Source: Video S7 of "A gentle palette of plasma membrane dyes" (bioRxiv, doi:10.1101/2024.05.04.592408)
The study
The authors make PK Mem dyes, cyanine plasma membrane stains carrying a triplet-state quencher (cyclooctatetraene) intended to limit light damage and bleaching, and test them on cell lines, primary cells, brain slices and live mouse brain with several kinds of microscopy.

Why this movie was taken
It tests the dye in long time-lapse super-resolution imaging, together with a mitochondrial dye. A live primary hippocampal neuron (species not stated in the text available; no genetic change mentioned) is filmed by structured illumination microscopy (SIM). Single panel: PK Mem 555 (grey) marks the cell membrane; PK Mito Deep Red (cyan-blue) marks mitochondria. The caption says an axon is shown, but does not say which process in the field it is. Imaging was at 0.5 Hz (one frame per 2 s); the printed clock runs from 00:00:00 (frame 1) to 04:13:02 (frame 7592). The file has about 476 distinct images, so they are probably about 32 s apart. Scale bar 2 µm.

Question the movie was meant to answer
What do the mitochondria and the cell membrane do over hours of SIM imaging, and can individual mitochondria be followed?

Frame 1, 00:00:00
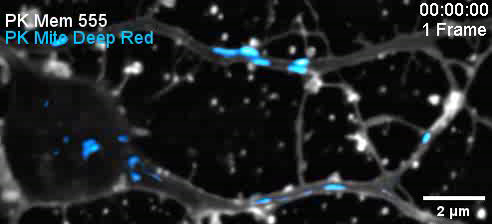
This is a living hippocampal neuron whose cell body gives off a tapering process toward its neighbours, while a second neurite runs roughly parallel and thin branches bridge the two. PK Mem 555 outlines the plasma membrane. PK Mito Deep Red marks mitochondria, which in neurons generally supply ATP and buffer calcium far from the soma. In other work, kinesin and dynein haul them along microtubules, with many pausing for long periods where they are anchored, and fission and fusion reshape them. The experiment asks whether such behaviour can be followed for hours, and whether cell and membrane tolerate the light.

At the start the neuron looks intact: neurite membranes are continuous, without widespread beading, and short spine- or filopodium-like protrusions line the shafts. Mitochondria are discrete, short rods aligned with the neurites, several clustered in the upper one, with long stretches empty. One sits beside a membrane-bright swelling on the right-hand branch, possibly a varicosity. The soma shows one irregular cluster and a few dots, with more at the base of its process. That is sparse for a soma, so probably most lie outside the focal plane or below display threshold. Shape alone does not identify the axon, and one frame cannot show which mitochondria are moving.

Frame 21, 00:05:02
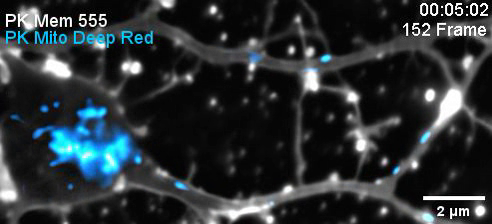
The neuron's mitochondria are moving and remodelling while its main neurites stay continuous and unbeaded. Several rods in the lower neurite change places within the first 46 s, too fast to match between views. From 00:46 one can be followed: it leaves the fork and enters the lower branch by 01:50, covering about 1 µm in 64 s, then only creeps. Such a run and slowdown fit kinesin-type transport giving way to braking or anchoring. In the upper neurite one mitochondrion leaves its partner, moves about 1 µm outward by 01:18 and parks, while the rest thin and fade in place, from focal drift, dye loss or depolarisation. On the branch to the varicosity, a second piece appears by 05:02 after the rod there had lengthened, by fission or arrival.

Somatic mitochondria rearrange between views, then abruptly form a large bright mass after 03:58. That is too fast for biogenesis, so pre-existing mitochondria probably entered focus or regained signal.

A thin bridging branch loses contact and shortens to a stub within 46 s, probably actin-driven retraction. Another bridge's upper junction is drawn roughly 0.6 µm away from the upper neurite by 03:58 and springs back by 05:02, as under tension. PK Mem 555 brightens, especially at the varicosity, perhaps through continued dye uptake.

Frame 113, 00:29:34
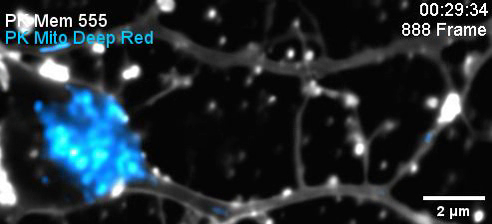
The neuron sends mitochondria outward along its lower neurite while its main neurites stay continuous and unbeaded. Between 19:26 and 19:58 a rod, probably one organelle, runs about 2 µm away from the soma (roughly 60 nm/s), reaches the foot of the bridge nearer the soma by 21:02 and parks until about 22:38, fitting a kinesin-type run followed by anchoring. Earlier, a small mitochondrion creeps almost 3 µm the same way between 08:14 and 14:38, about 7 nm/s. Against this traffic, one from the varicosity branch crosses the fork by 06:06 and stops by the other bridge's foot. A rod reaches the varicosity by 08:46 and stays against it for at least six minutes while fading; a signal beyond the swelling at 13:02–13:34 shows another mitochondrion, or part of this one, moving on. The upper neurite has emptied by 17:18 although its membrane stays sharp, making focal drift alone a weaker explanation than departure, dye loss or depolarisation.

Somatic mitochondria contract to a narrow band at 21:02, then fill a broad mass by 29:34. PK Mem 555 fades in soma and neurites alike, so it does not show whether the optical section moved.

Near the branch point, a thin bridge contacts the lower neurite, forms a small loop at 17:18, then straightens, probably through actin remodelling.

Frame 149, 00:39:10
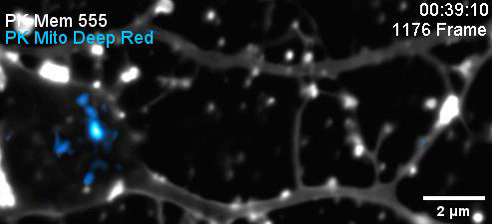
The neuron's neurite mitochondria look parked over these ten minutes. One in the process near the soma, one at the fork and one below the varicosity each stay within about a micrometre, probably anchored. They fade by 37:34 and are nearly or completely undetectable by 39:10.

Somatic mitochondria stay densely packed until 38:38, with elongated and looped forms rearranging, then shrink to a few clusters by 39:10. Meanwhile the soma interior, its outline and the process base keep the same appearance in PK Mem 555, so a large focal shift is unlikely. Mass loss within 32 s is also unlikely. In other cells this dye's signal falls when mitochondria depolarise [PMC8161535, PMC12700901], so a brief drop in potential is possible. A small focal change or an unstable mitochondrial image could look the same. Faint mitochondrial signals had also returned mid-upper neurite around 32:46–35:58, so some mitochondria there had remained or returned after it looked empty.

The thin bridge's foot slides about 0.3–0.4 µm along the lower neurite toward the fork, probably through actin-based remodelling of its adhesion. Main neurites remain continuous and unbeaded.

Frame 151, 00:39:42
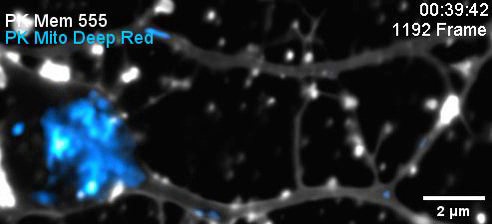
The neuron's somatic mitochondria are back within 32 s as a broad, lobed mass reaching the base of the lower process, so the sparse clusters at 39:10 did not reflect lost organelles. Neither biogenesis nor transport could plausibly refill the soma this fast. The soma outline, bright membrane patches and process base barely change in PK Mem 555, so the optical section cannot have moved far. A small focal shift, a brief, reversible depolarisation or an unstable mitochondrial image would each dim and restore signal widely, and the movie does not separate them.

Neurite mitochondria reappear too: two short pieces in the process near the soma and a small one at the fork, while the one below the varicosity remains faint. Their return close to earlier sites supports anchoring. A rod along the upper neurite near the soma, present until 38:38 and lost at 39:10, also returns at its old place.

Above the upper neurite, a thin protrusion now shows a clearer fork, perhaps filopodial remodelling. Main neurites remain continuous and unbeaded.

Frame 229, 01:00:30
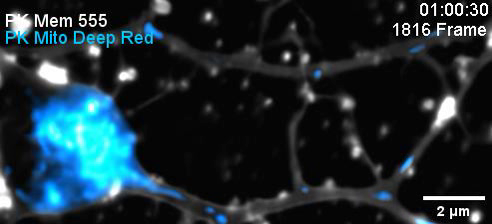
The neuron still holds well-stained mitochondria after an hour, and one can be followed. Below the varicosity, a rod stays put until about 46:38, then shifts progressively toward the fork, covering roughly 0.9 µm by 01:00:30. That creep, about 1 nm/s on average, is far below typical motor speeds, so brief pulls interrupted by tethering, or cytoskeletal drag, are likely. Meanwhile the fork mitochondrion stays anchored. Mid-upper neurite, a small one steps about 0.4 µm toward the soma between 49:50 and 53:34, then parks.

Somatic mitochondria fill, thin, then form a bright mass from 53:34, later tapering into the lower process. Several neurite mitochondria brighten together, fitting refocusing or, less certainly, higher membrane potential, and arguing against irreversible signal loss. The upper rod near the soma disappears while others brighten, however, so local movement probably contributes.

A short side branch on the thin bridge near the fork is lost by 53:34, probably by retraction. Main neurites remain continuous and unbeaded.

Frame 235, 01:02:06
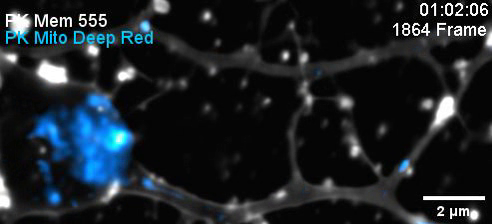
The neuron's mitochondria dim across soma and neurites in the last 32 s, after only local rearrangement until 01:01:34. The somatic mass thins to separate clumps, while mitochondria at the fork and mid-upper neurite fade almost in place, so they probably have not been transported away. PK Mem 555 shows the process base and neurite outlines unchanged across the step, which argues against a large focal shift. A small one, a brief depolarisation or an unstable mitochondrial image would also dim many organelles together. The dimming is uneven: the rod below the varicosity, the mitochondrion at the upper neurite near the soma and a cluster at the soma edge facing the neurites stay bright. That fits organelles at different depths, but differences in membrane potential could contribute.

The thin protrusion pointing toward the soma loses roughly 0.4 µm from its tip by 01:01:02, then bends and changes shape, probably through actin-driven retraction. Main neurites remain continuous and unbeaded, so the mitochondrial dimming comes without visible membrane injury.

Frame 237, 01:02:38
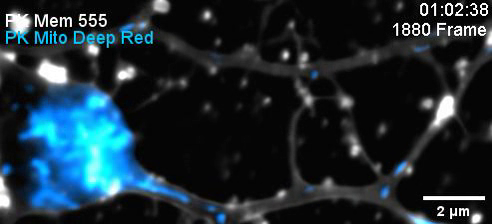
The neuron's mitochondria recover their signal within 32 s, so the dimming at 01:02:06 was reversible and involved no lasting loss. Somatic mitochondria again form a dense mass continuous with elongated ones entering the lower process, while those at the fork and mid-upper neurite return at nearly the same sites, as anchored organelles would.

Recovery is uneven: the cluster at the soma edge, brightest before, is now weaker, while a band nearer the base of the process has become brightest. This change of pattern is hard to explain by a cell-wide repolarisation alone. Local rearrangement or a small focal shift is more likely, small because the membrane outlines and process base stay put in PK Mem 555. Near the soma, the upper neurite now shows two mitochondrial pieces where one was clear; fission cannot be separated from refocusing or arrival.

The thin protrusion pointing toward the soma straightens and its forked tip is no longer distinct, probably through actin remodelling. Main neurites remain continuous and unbeaded.

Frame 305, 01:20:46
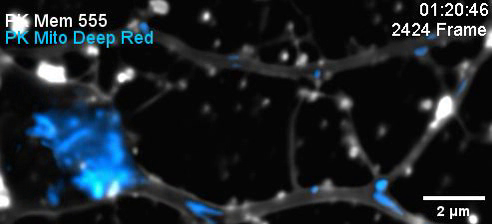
The neuron's mitochondria converge at the fork from two branches. The rod tracked below the varicosity leaves its branch and meets the anchored fork mitochondrion by 01:04:46. A third, already in the lower branch, creeps about 0.7 µm back toward the fork between 01:07:58 and 01:12. By 01:14:22 one continuous, curved body runs from the fork into the lower branch, then narrows between a rounded end and a rod by 01:20:46. Fusion followed by constriction is possible, but tight apposition at this resolution would look the same.

Beyond the varicosity, another mitochondrion creeps toward the swelling, covering about 1.2 µm in 15 minutes (roughly 1.3 nm/s). This again suggests tethered, intermittent pulling or cytoskeletal drag rather than sustained motor runs. Mid-upper neurite, one stays parked while a smaller neighbour nearer the soma creeps roughly 0.6 µm outward by 01:19:42.

In the process near the soma, mitochondria now lie farther out and its base has emptied, suggesting net outward movement, although signal changes add uncertainty. The somatic mass stays dense until 01:14:22, resolves into loops and filaments by 01:17:34, then shrinks, with no cause shown.

The thin bridge's upper junction repeatedly reshapes, probably by actin remodelling; main neurites remain unbeaded.

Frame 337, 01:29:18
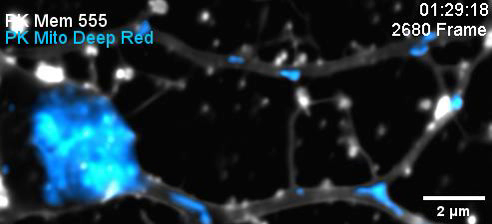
The neuron's mitochondria gather at junctions and mix stop-and-go with creeping movement. At the fork, the earlier constriction does not end in fission. The parts form one wedge that, by 01:29:18, extends a third arm into the lower neurite toward the soma, consistent with fusion and pulling, though close apposition remains possible. Mid-upper neurite, the parked mitochondrion shifts about 0.7 µm toward the soma between 01:23:58 and 01:25:02, then halts. A smaller neighbour meets it by 01:28:14, and they look like one body a minute later. Beyond the varicosity, the creeping mitochondrion reaches the swelling and stops, probably captured there.

Mitochondria reappear at the base of the process near the soma at 01:26:06, so its earlier emptying was temporary. The somatic mass thins twice and refills within about two minutes each time, which rules out organelle loss but does not say why the signal fluctuates.

The thin bridge's upper junction compacts and visibly loses its link to the upper neurite by 01:28:14, probably through actin-driven retraction.

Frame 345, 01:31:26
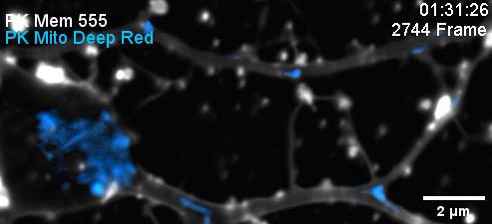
The neuron's mitochondria dim together again, mostly in place, within about a minute. After only modest weakening by 01:30:22, the somatic mass breaks up by 01:31:26 into clumps and fine filaments, while mitochondria at the fork, in the process near the soma and mid-upper neurite thin but stay close to their earlier sites, as anchored organelles would. The process base and neurite membranes keep their profile in PK Mem 555, so the optical section cannot have moved far. A small focal change, partial depolarisation or an unstable mitochondrial image all remain possible.

At the fork, the mitochondrial body keeps its wedge shape, but its arm toward the soma shortens, through withdrawal or loss of signal. A small mitochondrion at the foot of the thin bridge brightens in place by 01:30:22, then disappears; departure and signal loss cannot be separated. The one captured at the varicosity fades to a trace, so whether it stays docked is now uncertain. Main neurites remain continuous and unbeaded.

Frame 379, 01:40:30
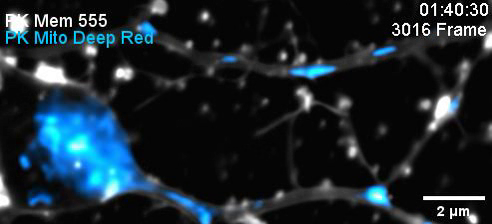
The neuron's mitochondrial signal sinks further until 01:35:42, when only a few somatic filaments remain, returns by 01:37:50, dips again by 01:39:26 and is brightest at 01:40:30. One short somatic filament and the clump beside it reappear almost in place, so organelle loss is very unlikely. The process base looks the same in PK Mem 555 throughout, so the cause stays open between a small focal change, a transient depolarisation and unstable imaging of the mitochondria. The mitochondrion beside the varicosity also returns, suggesting it stayed docked.

Some changes look local. The parked mid-upper mitochondrion lengthens from about 0.6 to 1.1 µm by 01:33:02 while others dim, through stretching or joining a neighbour. Farther out, a rod, probably the same one, shifts about 1.5 µm toward the soma after 01:38:22, consistent with an intermittent dynein-type run. In the lower neurite, a small mitochondrion leaves the foot of the bridge after 01:33:34 and creeps about 1.3 µm somaward by 01:38:54, roughly 4 nm/s. The fork mitochondrion loses its arm into the lower branch and becomes compact.

The thin bridge's upper junction sends out a filopodium-like protrusion, reaching roughly 2.5 µm by 01:35:42 before shortening and changing angle, probably through actin growth and retraction. Main neurites remain unbeaded.

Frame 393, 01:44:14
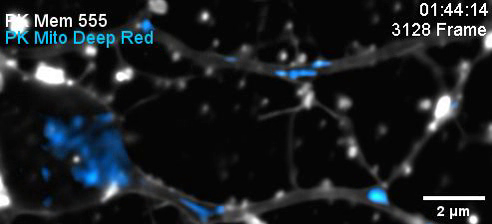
The neuron moves mitochondria toward the soma in two neurites, and both travellers stop beside other mitochondria. In the upper neurite, the rod farther out barely moves until 01:41:34, then covers about 1.8 µm within 32 s (at least 55 nm/s), slows, and halts against the parked mid-neurite mitochondrion by 01:43:10. They lie side by side and still look separate, so docking is likelier than fusion. The parked one shifts about 0.4 µm somaward, partly jiggling back, and a small piece separates at its somaward end by 01:43:42, perhaps by fission. In the lower neurite, a faint mitochondrion also moves about 1.1 µm somaward by 01:42:06, to the tip of the one in the process. Both fit intermittent dynein-type pulling.

Somatic mitochondria dim gradually. The fork mitochondrion looks steadily bright, but its signal is saturated, so it cannot show whether the dimming is cell-wide.

The bridge's filopodium-like protrusion bends, then swings toward the upper neurite, keeping most of its length. Main neurites remain unbeaded.

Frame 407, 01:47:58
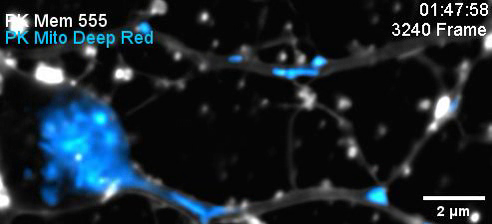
The neuron's somatic mitochondria brighten, dim and refill again within 32 s steps, too fast for biogenesis or transport. Mitochondria in the process, in the upper neurite and at the varicosity rise and fall with them, and the fork body changes more weakly because its signal is near saturation. The membranes around them do not change: a membrane spot within the soma's outline stays sharp and the neurites keep their brightness. A focal jump large enough to hide mitochondria inside thin neurites should have altered those membranes, so any shift is probably small. A shared fluctuation in membrane potential or in the imaging of the mitochondria remains possible.

Mid-upper neurite, the traveller stays docked and ends as a compact body against the parked rod's outer end, with no clear fusion. The parked rod looks continuous again, so the suggested fission was probably only a pinch or overlap. By 01:47:58 mitochondria form a nearly unbroken column from soma into process, through elongation, movement or signal recovery.

The bridge's protrusion swings further, then is nearly gone by 01:47:58, probably through actin-driven retraction or tilting out of focus. Main neurites remain unbeaded.

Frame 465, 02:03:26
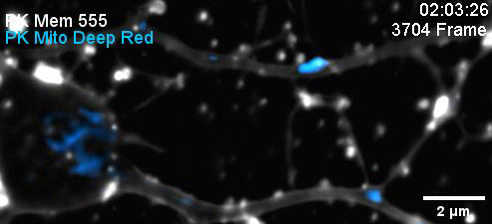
The neuron's two docked mid-upper mitochondria now probably fuse. They still show separate lobes at 01:50:38 but form one smooth rod, about 1.6 µm long, by 01:52:46 and stay joined afterwards; tight overlap remains possible. By 02:00:46 the rod is only about 1.2 µm long, having lost its somaward end, by contraction or overlap. A smaller neighbour barely moves until 01:58:06, then creeps about 0.7 µm somaward, suggesting release from its anchor.

After 01:58:06 the dense somatic mass thins to filaments, the process near the soma nearly empties, and the varicosity mitochondrion disappears. The process base keeps its two membrane edges in PK Mem 555, so the optical section has not clearly moved; partial depolarisation or unstable imaging of the mitochondria is as possible as a small focal change.

The soma extends a filopodium-like protrusion, from a stub at 01:57:02 to about 1 µm by 01:58:06 and roughly 1.5 µm by 02:00:14, at a pace that suits actin polymerisation. The thin bridge bends onto a neighbouring membrane spot, and its foot slides about 0.5 µm away from the fork, reversing its earlier shift. Main neurites remain unbeaded.

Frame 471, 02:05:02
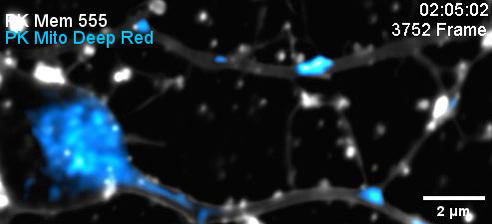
The neuron's somatic mitochondria return in an uneven sequence, filling out by 02:03:58, thinning slightly at 02:04:30, then forming a dense mass that continues into the lower process by 02:05:02. A diagonal filament and two round bodies hold nearly the same places through the first two steps, so existing organelles are regaining signal rather than new ones arriving. The process base looks alike in PK Mem 555 before and after, so the recovery comes without a visible change of optical section. Repolarisation, a small refocus or steadier imaging could each explain it. The varicosity mitochondrion reappears, faint but in place, so it probably stayed docked.

Mid-upper neurite, the fused rod remains one body but is still only about 1.2 µm long despite its brighter signal, making real shortening likelier than defocus. Its smaller neighbour's somaward creep has stopped, with a slight shift back of about 0.2 µm.

The soma's protrusion keeps most of its length while its tip swings and straightens, so its earlier extension was genuine. Main neurites remain unbeaded.

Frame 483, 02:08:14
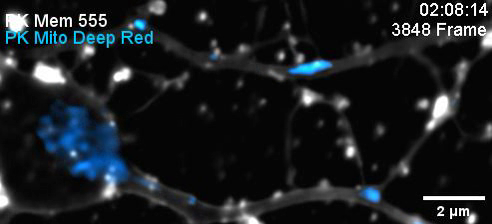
The neuron's fused mid-upper mitochondrion elongates while most other mitochondria dim. It holds at about 1.1 µm until 02:06:06, then its somaward end extends as a thin tip within 32 s, reaching about 1.5 µm by 02:07:42 and 1.4 µm at the end. Its outer end barely moves, so probably one end is anchored and the other pulled, perhaps by dynein. Its smaller neighbour shifts about 0.3 µm somaward by 02:06:06, then stays put and fades. In the lower process, a small mitochondrion creeps the opposite way, about 0.3 µm outward between 02:06:38 and 02:08:14, so direction is set locally.

Somatic mitochondria thin within the first 32 s, partly refill, then thin again. A diagonal rod recurs at nearly the same site, so the network persists. The process base keeps the same profile in PK Mem 555, so refocusing is not visibly the cause, and modest depolarisation remains possible.

The soma's protrusion shortens from about 1.2 µm to a stub by 02:08:14, probably by actin-driven retraction, since it stayed visible while mitochondrial signal came and went. The thin protrusion pointing toward the soma meanwhile lengthens and forks at its tip. Main neurites remain unbeaded.

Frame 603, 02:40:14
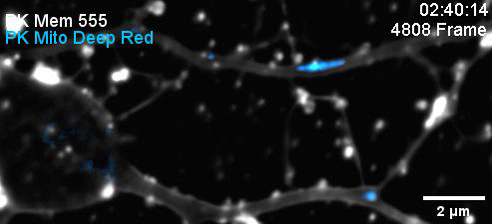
The neuron keeps its mid-upper mitochondrion elongated, but the pull on it reverses. It is about 1.7 µm long by 02:13:34 and shifts slightly somaward by 02:18:54, then moves about 0.35 µm outward by 02:24:14 and largely holds there. Its outer end finishes about 0.4–0.5 µm farther out, so it was not firmly anchored as I suggested; opposing motors are probably in play. Its small neighbour stays parked.

Somatic mitochondria fill and thin repeatedly. They nearly vanish at 02:35:26, refill at 02:37:02 and nearly vanish again by 02:40:14, each refill weaker than the early ones. The fork mitochondrion shrinks in place too, while the upper rod and its small neighbour stay bright. The process base looks the same through these steps in PK Mem 555, so they are not explained by a visible focal shift. Besides the brief fluctuations, this cell's soma and lower neurite are losing signal progressively, through dye loss, falling potential or slow focal drift.

The foot of the bridge nearer the soma, separated from the lower neurite by a dark gap, condenses into a bulb by 02:33:18, as a retracting tip would. The thin protrusion pointing toward the soma lengthens by roughly 0.4 µm and appears to touch or nearly touch it, probably through actin-driven growth. Main neurites remain unbeaded.

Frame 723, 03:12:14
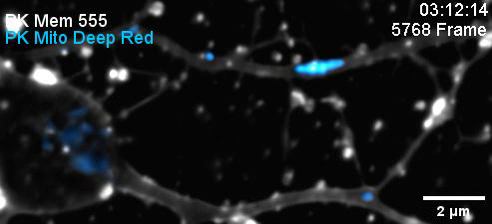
The neuron's upper-neurite mitochondria have settled into long-term parking. The mid-upper rod stays within roughly 0.15 µm and keeps most of its length, about 1.6–1.7 µm, so the earlier back-and-forth pulling has quietened. Its small neighbour also stays put at steady brightness. The fork mitochondrion holds its place but dwindles to a small spot, so it is probably tethered yet losing dye, potential or focus.

Somatic mitochondria refill by 02:45:34, thin, nearly disappear at 03:06:54 and partly return by 03:12:14, again clustering near the process base, so the near-loss at 02:40:14 was reversible. Each return is fainter than the last strong one, which points to a progressive loss beneath the brief fluctuations. The process base slowly fills in with PK Mem 555 and a spot in the soma stays sharp, so slow focal drift toward the membrane may contribute, and falling membrane potential remains possible.

The thin bridge's upper crosslink breaks within the last 32 s while the membranes beside it stay sharp, probably by tension or actin-driven retraction, and the soma's protrusion shortens. Main neurites remain continuous and unbeaded after more than three hours.

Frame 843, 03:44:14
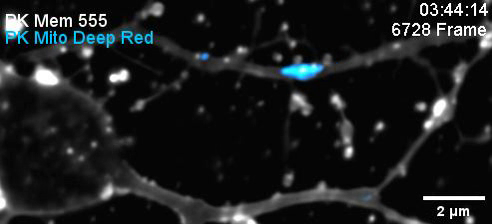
The neuron's mid-upper mitochondrial body creeps somaward over 32 minutes, about 0.45 µm at its leading end and 0.75 µm at its outer end, ending the parking and suggesting weak net dynein-type pulling. It shows two lobes with a notch or gap from about 03:14:22, then looks single and shorter, about 1.35 µm, once the outer lobe has moved in by 03:33:34. That weakens my earlier fusion claim: two docked mitochondria may have overlapped throughout, although fission and refusion are possible. Its small neighbour shifts perhaps 0.2 µm the same way.

Somatic mitochondria nearly vanish by 03:13:50 and leave only faint traces, while the fork mitochondrion fades, flickering in place. The upper body and its small neighbour keep their signal, which argues against uniform depolarisation or dye loss. The soma is greyer and more speckled in PK Mem 555 and the process base fills in, so the section there has probably drifted slowly toward the cell surface, though a fall in this cell's mitochondrial potential is not excluded.

The thin bridge's thread detaches from the fork at about 03:24 and shortens to almost nothing within some five minutes, probably by release of tension and actin-driven retraction. The protrusion toward the soma shortens about 0.4 µm by 03:33:34. Main neurites remain unbeaded.

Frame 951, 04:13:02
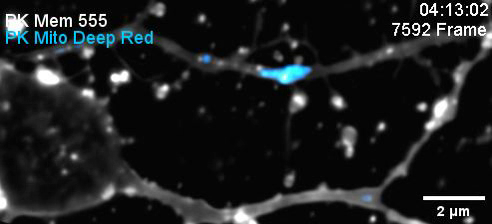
The neuron's mid-upper mitochondrial body keeps creeping toward the soma, then parks. Its somaward end advances about 0.6 µm and its outer end about 0.35 µm, mostly by 03:58:38, so it stretches to roughly 1.7 µm. Probably weak dynein-type pulling acts mainly on the leading end before tethering resumes. At 04:03:26 it dims into a thin rod, a round centre and an outer arm, then looks continuous again, suggesting several apposed mitochondria or one branched one. Its small neighbour and the fork mitochondrion dim or vanish then and return in place, by refocusing, a potential change or unstable imaging. Somatic mitochondria stay almost undetectable, while the soma and process base continue to fill in with PK Mem 555.

The protrusion toward the soma shortens about 0.8 µm, mostly by 03:49:02, into a compact bulb. A beaded thread below the upper neurite parts between 04:02:22 and 04:04:30, leaving rounded pieces. Actin-driven retraction and membrane tension are probable causes, but light damage to these fine processes is not excluded.

Main neurites remain continuous and unbeaded after four hours.

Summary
This hippocampal neuron keeps mitochondria along its neurites, parking most and moving a few in short runs or slow creeps, probably through motors working against tethers. Around 00:19–00:21 a rod ran outward along the lower neurite at roughly 60 nm/s and parked at a bridge foot. From 00:47 another crept toward the fork at about 1 nm/s, joining the mitochondrion there by 01:05; a third came back from the lower branch by 01:12. At 01:41:34–01:42:06 an upper-neurite mitochondrion moved somaward at 55 nm/s or more and docked beside a parked one. They looked merged by 01:52, but later lobes and gaps leave fusion unproven. That body elongated, parked, then crept somaward after 03:12.

Somatic mitochondria repeatedly dimmed and refilled within 32 s, too fast for biogenesis or transport. Neurite mitochondria usually changed with them while nearby membranes did not, so large focal jumps are unlikely; small ones, potential changes or unstable imaging remain possible. Separately, signal in the soma, lower process and fork fell progressively after about 01:15 and was almost gone from the soma by 03:14, while upper-neurite mitochondria stayed bright. Filopodium-like protrusions, probably actin-driven, extended, swung and retracted, and the thin bridges lost connections. The main neurites stayed continuous and unbeaded throughout.

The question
Partly. PK Mem 555 still outlines the membrane at 04:13:02: the main neurites persist while thin bridges and protrusions remodel or are lost. Some mitochondria can be followed well, including the rod below the varicosity (00:22–01:05), the docking traveller (01:40:30–01:44:14) and the mid-upper body (01:52:46–04:13:02). A fork mitochondrion stays near one site while fading.

Identity is lost in the fast early traffic, where views 32 s apart are too sparse, and somatic mitochondria are too dense and unstable in signal to follow individually. Fusion and fission remain unresolved. Without unilluminated controls, or axon, focal-plane and potential markers, the movie cannot establish light tolerance, axonal identity or lasting mitochondrial health.

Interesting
1. Mitochondria stop at junctions. One stays near the fork for hours, and one docks at the varicosity for at least 35 minutes after an earlier stop there of over six. Local tethers could supply ATP or buffer calcium; in cultured neurons syntaphilin and DISC1 set how many axonal mitochondria stay anchored [PMC4930613]. Parking is fairly certain, its cause is not. Test with syntaphilin or actin perturbation plus calcium and ATP sensors.

2. Mitochondrial signal is lost unevenly: soma and lower neurite fade, the upper neurite does not. The dye depends on membrane potential [PMC8161535] and, in neurons, somatic mitochondria have lower potential than those in neurites [PMC12700901]. Falling potential, dye loss, slow focal drift at the soma, or a different parent cell for the upper neurite could explain this. The fading is fairly certain, the cause a guess. Test with z-stacks and lifetime imaging of the same dye.

3. Thin bridges fail while main neurites persist. A crosslink breaks at 03:12, a thread detaches from the fork at about 03:24 and shrinks within minutes, another thread parts by 04:04:30, and one bridge foot ends as a bulb. Normal pruning, tension or selective light damage could be responsible. Loss of these links is fairly certain, since membranes beside them stay sharp. Test with unilluminated and dose-matched controls and actin labelling.

